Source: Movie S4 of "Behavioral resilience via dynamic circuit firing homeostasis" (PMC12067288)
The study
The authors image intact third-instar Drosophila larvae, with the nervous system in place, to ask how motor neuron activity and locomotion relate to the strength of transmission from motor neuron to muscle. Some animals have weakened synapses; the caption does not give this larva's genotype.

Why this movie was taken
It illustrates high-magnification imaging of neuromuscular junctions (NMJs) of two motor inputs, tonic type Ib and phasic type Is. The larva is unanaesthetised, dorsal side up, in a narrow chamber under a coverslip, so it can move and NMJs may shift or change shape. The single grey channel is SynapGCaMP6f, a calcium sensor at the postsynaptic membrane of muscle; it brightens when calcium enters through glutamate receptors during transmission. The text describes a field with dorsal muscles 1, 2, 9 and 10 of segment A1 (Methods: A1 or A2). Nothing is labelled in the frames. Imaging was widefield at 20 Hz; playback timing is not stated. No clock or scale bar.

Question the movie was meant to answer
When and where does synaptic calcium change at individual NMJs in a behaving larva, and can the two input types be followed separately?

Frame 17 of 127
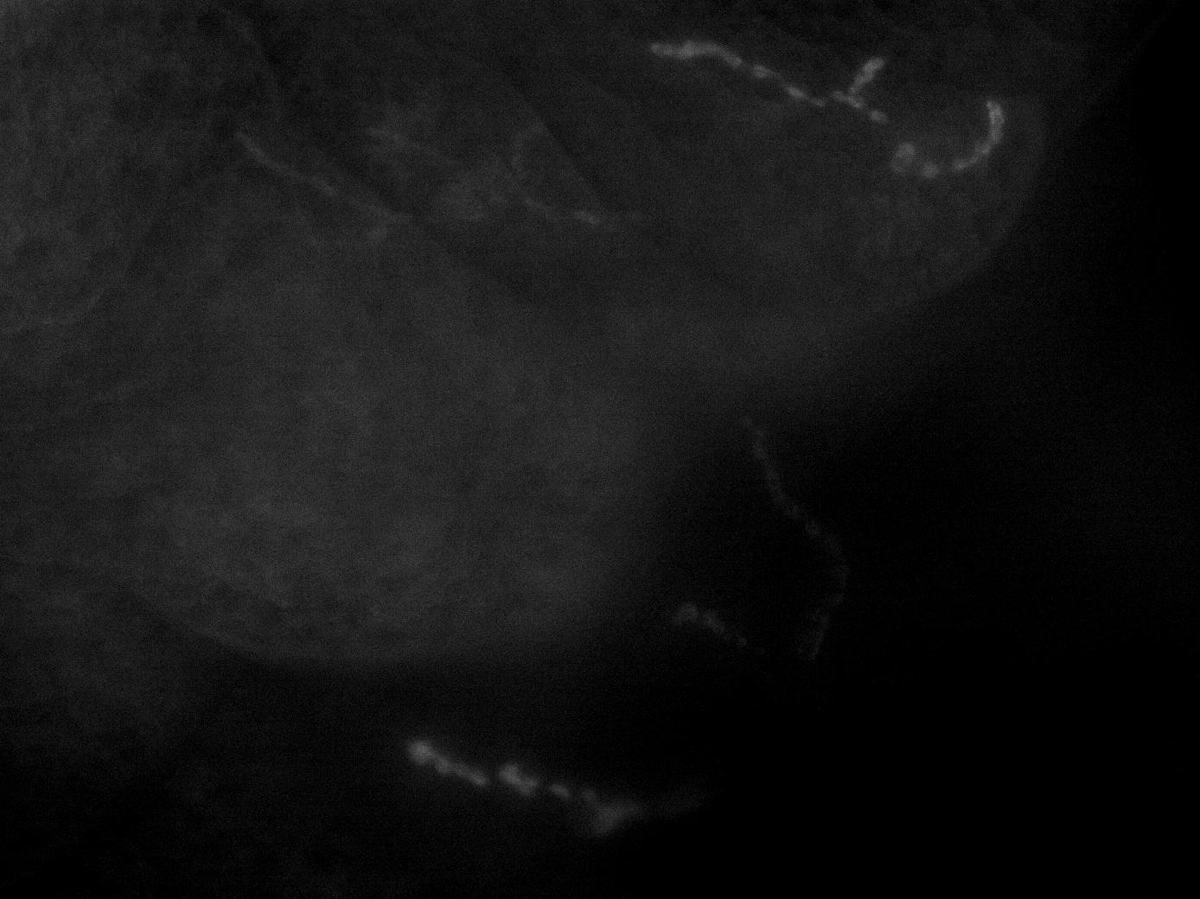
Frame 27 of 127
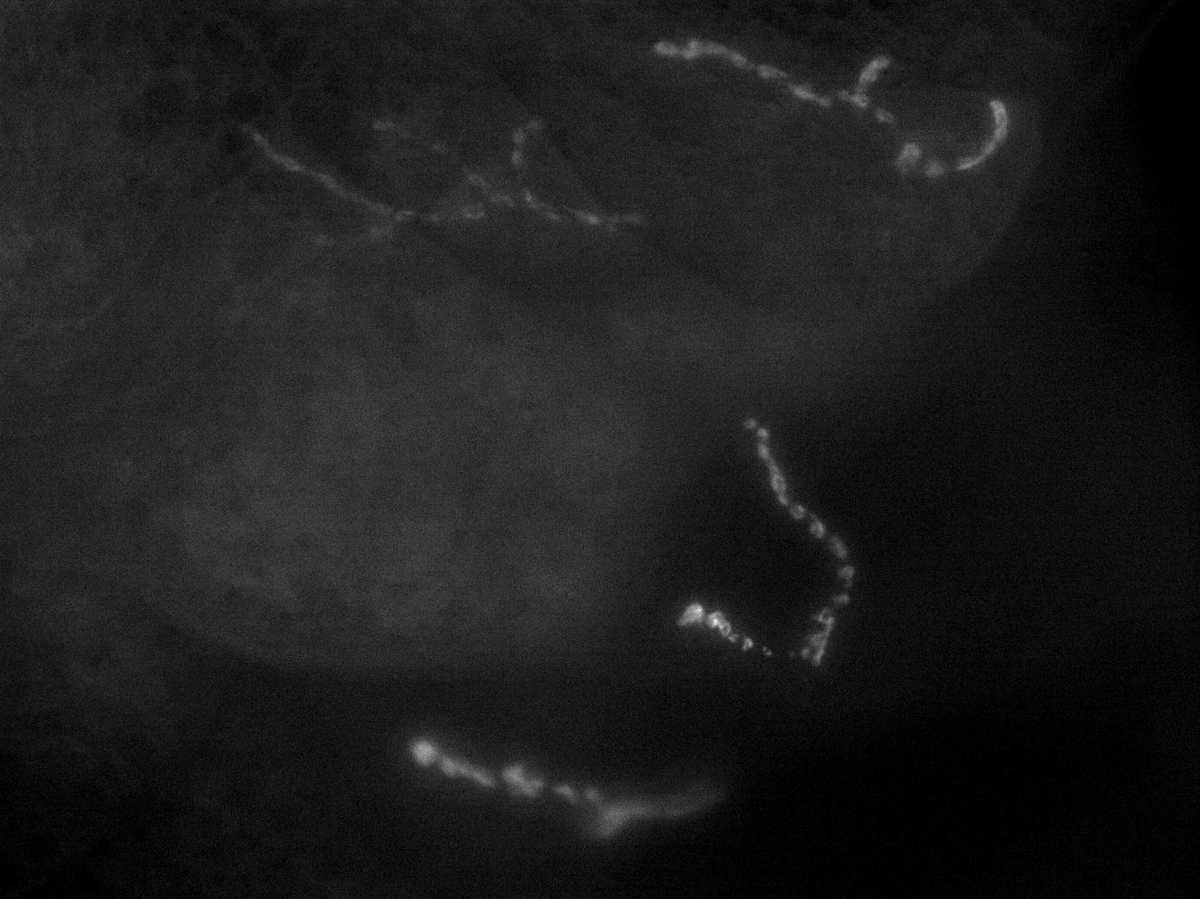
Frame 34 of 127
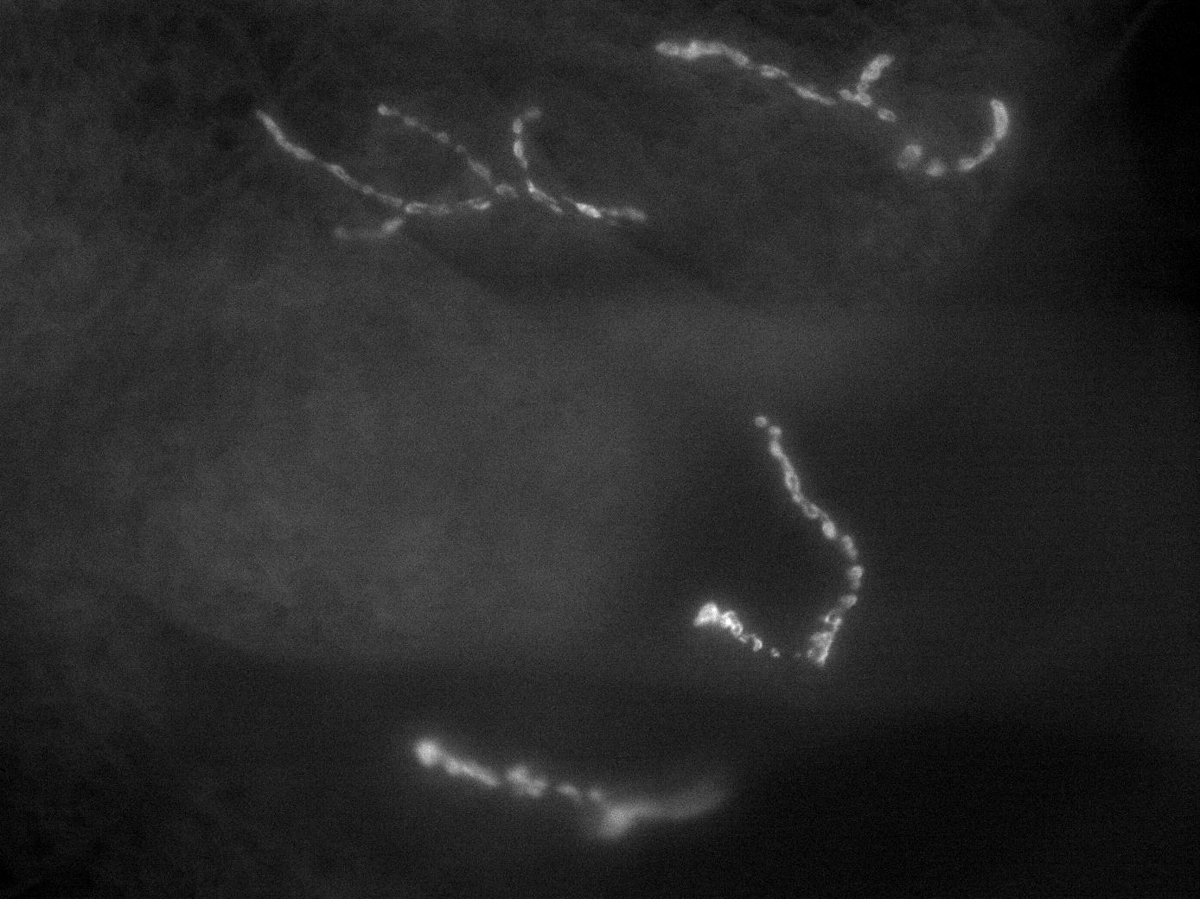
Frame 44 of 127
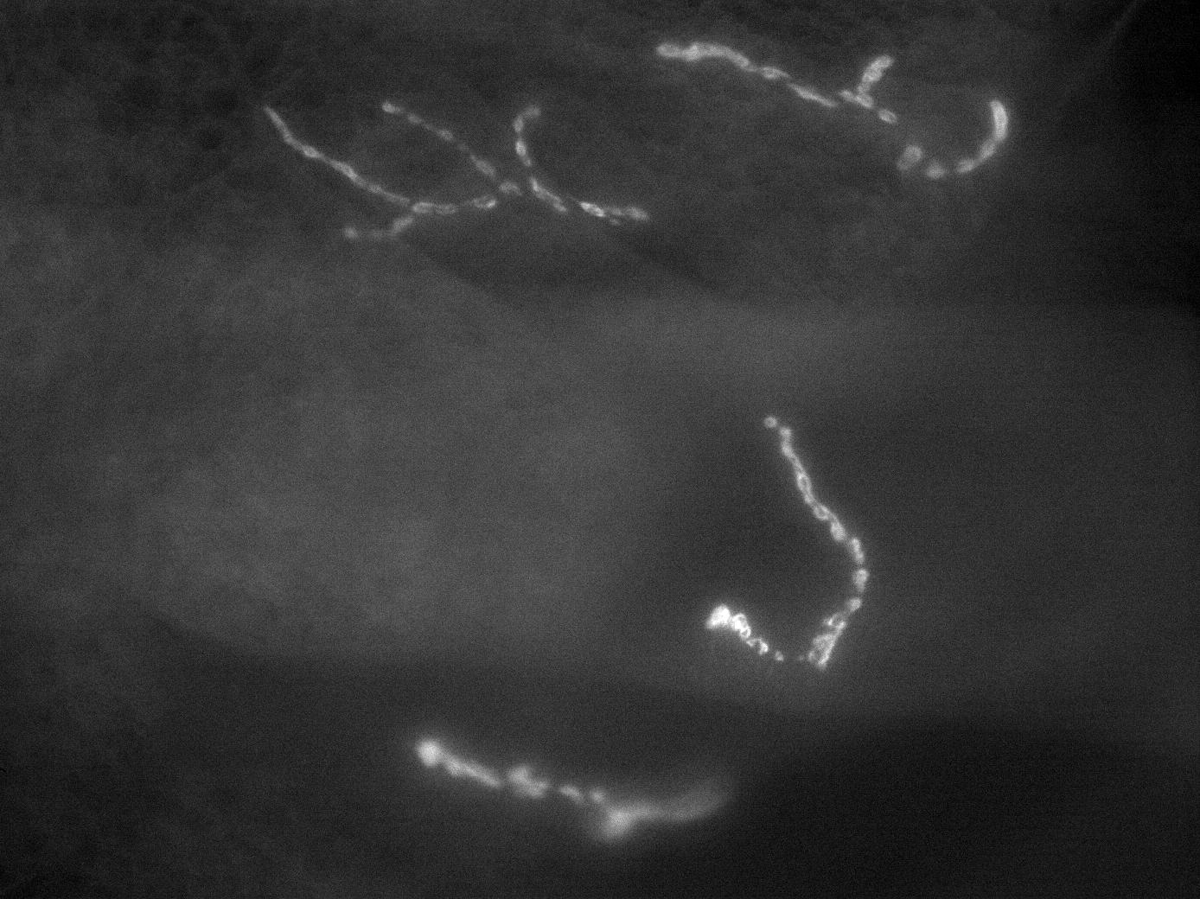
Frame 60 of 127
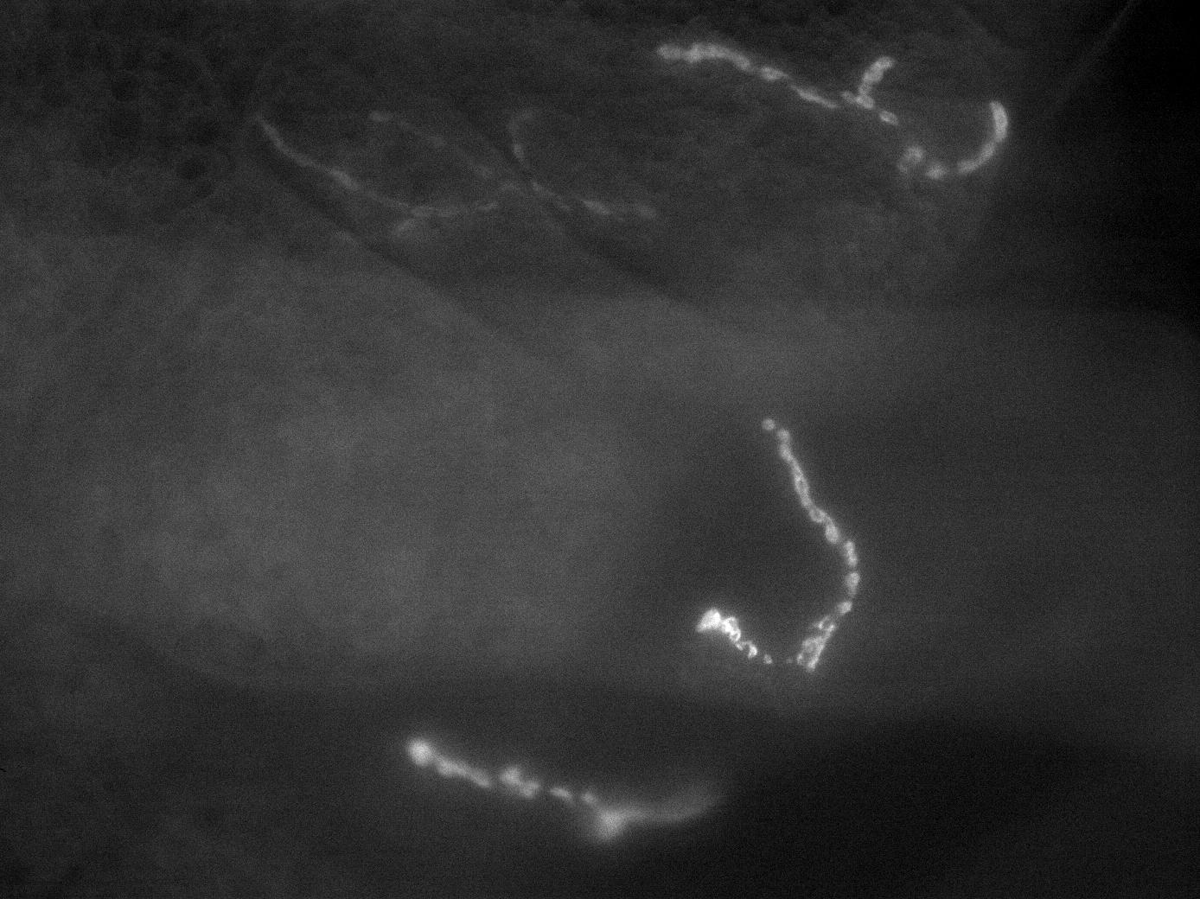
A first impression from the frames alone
The recruitment order of large-bouton (presumed Ib) inputs reverses between bouts: the upper arbor is first in one and last in the next. Seen: the upper arbor is the first junction lit (by frame 4), before the chain's first pulse and before the lowest and fine arbors. It fades almost to rest by 76 and stays dim through 98 while the chain, lowest and fine arbors are active again, then comes on abruptly by 101. Knowledge: dorsal muscles 1, 2, 9 and 10 each have their own Ib neuron, so independent timing is possible. Inference: the order is not a fixed property such as Ib excitability. Premotor circuits may reassign which muscle leads, for example between different movements or between a wave and a local adjustment. Two bouts cannot show a rule.

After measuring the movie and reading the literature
One muscle input leads, then comes last
In a single film of one live fly larva, one nerve-to-muscle connection switched on before its neighbours in one burst of activity and after them in the next, which fits the known ability of larvae to retime some muscles between movements.

Each larval body-wall muscle has its own tonic (Ib) motor neuron and shares a phasic (Is) one. The first reader saw the upper large-bouton arbor light first in one bout and last in the next, and inferred that Ib recruitment order is not fixed.

What cannot be tested comes first: the larva's behaviour, genotype and arbor identities are unknown, and no other opened movie shows one segment twice. Everything below rests on two episodes in one larva.

The observation holds. With a noise-based threshold, first onsets are upper 4, chain 5, lowest 9 and fine 11. The upper arbor then returns to rest by 73 and stays there through 98 (5.8, against 5.6-6.2 at the start), while the chain is at 0.42-0.81 of its range, the lowest arbor restarts at 79 and the fine arbor at 83. The upper arbor returns at 99. It is visible at resting brightness throughout and sharp one frame later, so focus is an unlikely cause.

Robustness is uneven. In the second episode the upper arbor is last at 7 of 7 thresholds, 17-20 frames after the lowest arbor wherever that onset is measurable. In the first it leads the lowest arbor at 6 of 7, but at half-maximum it follows it, and its earliest lead over the chain is one frame. The first order is carried by brief early pulses. The chain never returns to rest, so it has no second onset, and 'reversal' describes one arbor, not the whole sequence.

The interpretation is partly supported. A strictly fixed onset order does not fit these two episodes; that premotor circuits reassign it is inference. The authors say that waves and head-sweep-type bouts cannot be separated in this view. In Movie S3's single forward wave, the lower cluster leads in 3 of 3 segments, which gives no support for reversal within a wave.

The source paper plots durations, fractions and delays between segments, not timing between Ib inputs. The principle is known: Zarin et al. (PMC6994239) found muscle 2 early in forward and late in backward crawling, with muscles 1, 9 and 10 in earlier backward groups. If the upper arbor is MN2-Ib, the movie might show that switch; identity and direction are unproven. Asymmetric anterior activity in turning (PMC4637366) is an equally open route.

This is a real example of a known kind. What would decide its meaning is many bouts from the six-minute recordings, identified arbors and a view of wave direction.

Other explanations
Probabilities overlap, since (a) and (c) can be forms of retiming.
(a) Local A1/thoracic movement such as a head sweep, about 35%. For: the authors cannot separate these from waves in this view; A1-A5 asymmetry occurs in turning (PMC4637366); separation between upper arbor and chain changes by up to 46 px, a non-uniform deformation. Against: head not in view; not shown that the field spans the midline.
(b) Focus hides the upper arbor, below 5%. Against: visible at resting brightness, sharp one frame later. For: noisier width when silent.
(c) One prolonged engagement in which the upper arbor pauses, about 30%. For: chain never returns to rest. Against: lowest falls to 0.06 of its range and the fine arbor to rest, and both restart first.
(d) Fixed order set by Ib excitability, about 5%. Against: the onset ranks in these two episodes. For: with brief early pulses ignored, episode 1 margins shrink, and at 50% threshold upper follows lowest; S3 order is constant in 3 of 3 segments.
(e) Weakened synapses lengthening Ib bouts (genotype unknown), about 10% contribution: might explain the persistent chain, not the order.
(f) Fine arbor is Is or mixed: does not affect upper against lowest.

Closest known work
Nearest, opened: PMC6994239 (Zarin 2019). Same: single muscles, including dorsal muscle 2, switch between early and late recruitment in forward against backward crawling; muscles 1, 9 and 10 stay in early backward groups; variation noted. Differs: muscle calcium, sorted by behaviour. Left as new: only that such a rank change is visible at the synapses of one input in consecutive episodes of one animal.
PMC4637366 (Pulver 2015, opened): dorsal and transverse motor neuron order in fictive waves; asymmetric anterior activity in turning. Differs: not individual dorsal Ib inputs.
PMC13615696 (rolling, opened): a muscle sequence distinct from crawling. Differs: other behaviour, muscle calcium.
PMC11725921 (opened): in vivo SynapGCaMP of Ib bouts; no order among Ib inputs in passages read.
PMC4980426 (Zwart 2016, abstract only): sequential motor pools have identical excitability and divergent premotor input; different pools.
PMC3156121 (abstract only): head sweeps between peristaltic runs.

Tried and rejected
Fixed-template tracking failed for chain and fine arbor at large shifts, replaced by sequential tracking. My earlier statement that chain, lowest, fine keeps its order in both episodes is withdrawn: the chain has no second onset, and chain and lowest swap in episode 1 at thresholds of 20% and above. Wave direction from tissue displacement gave no answer. A claim that Is inputs fire before the upper Ib was dropped: the knot near the upper arbor and the chain's partner step up together at frame 84 and correlate with the fine arbor over 77-98 (r = 0.86-0.91), but frame-to-frame changes do not (0.02-0.06), and the knot is absent when the fine arbor is bright in episode 1. Defocus, saturation, bleaching and repeated frames do not explain the silence.

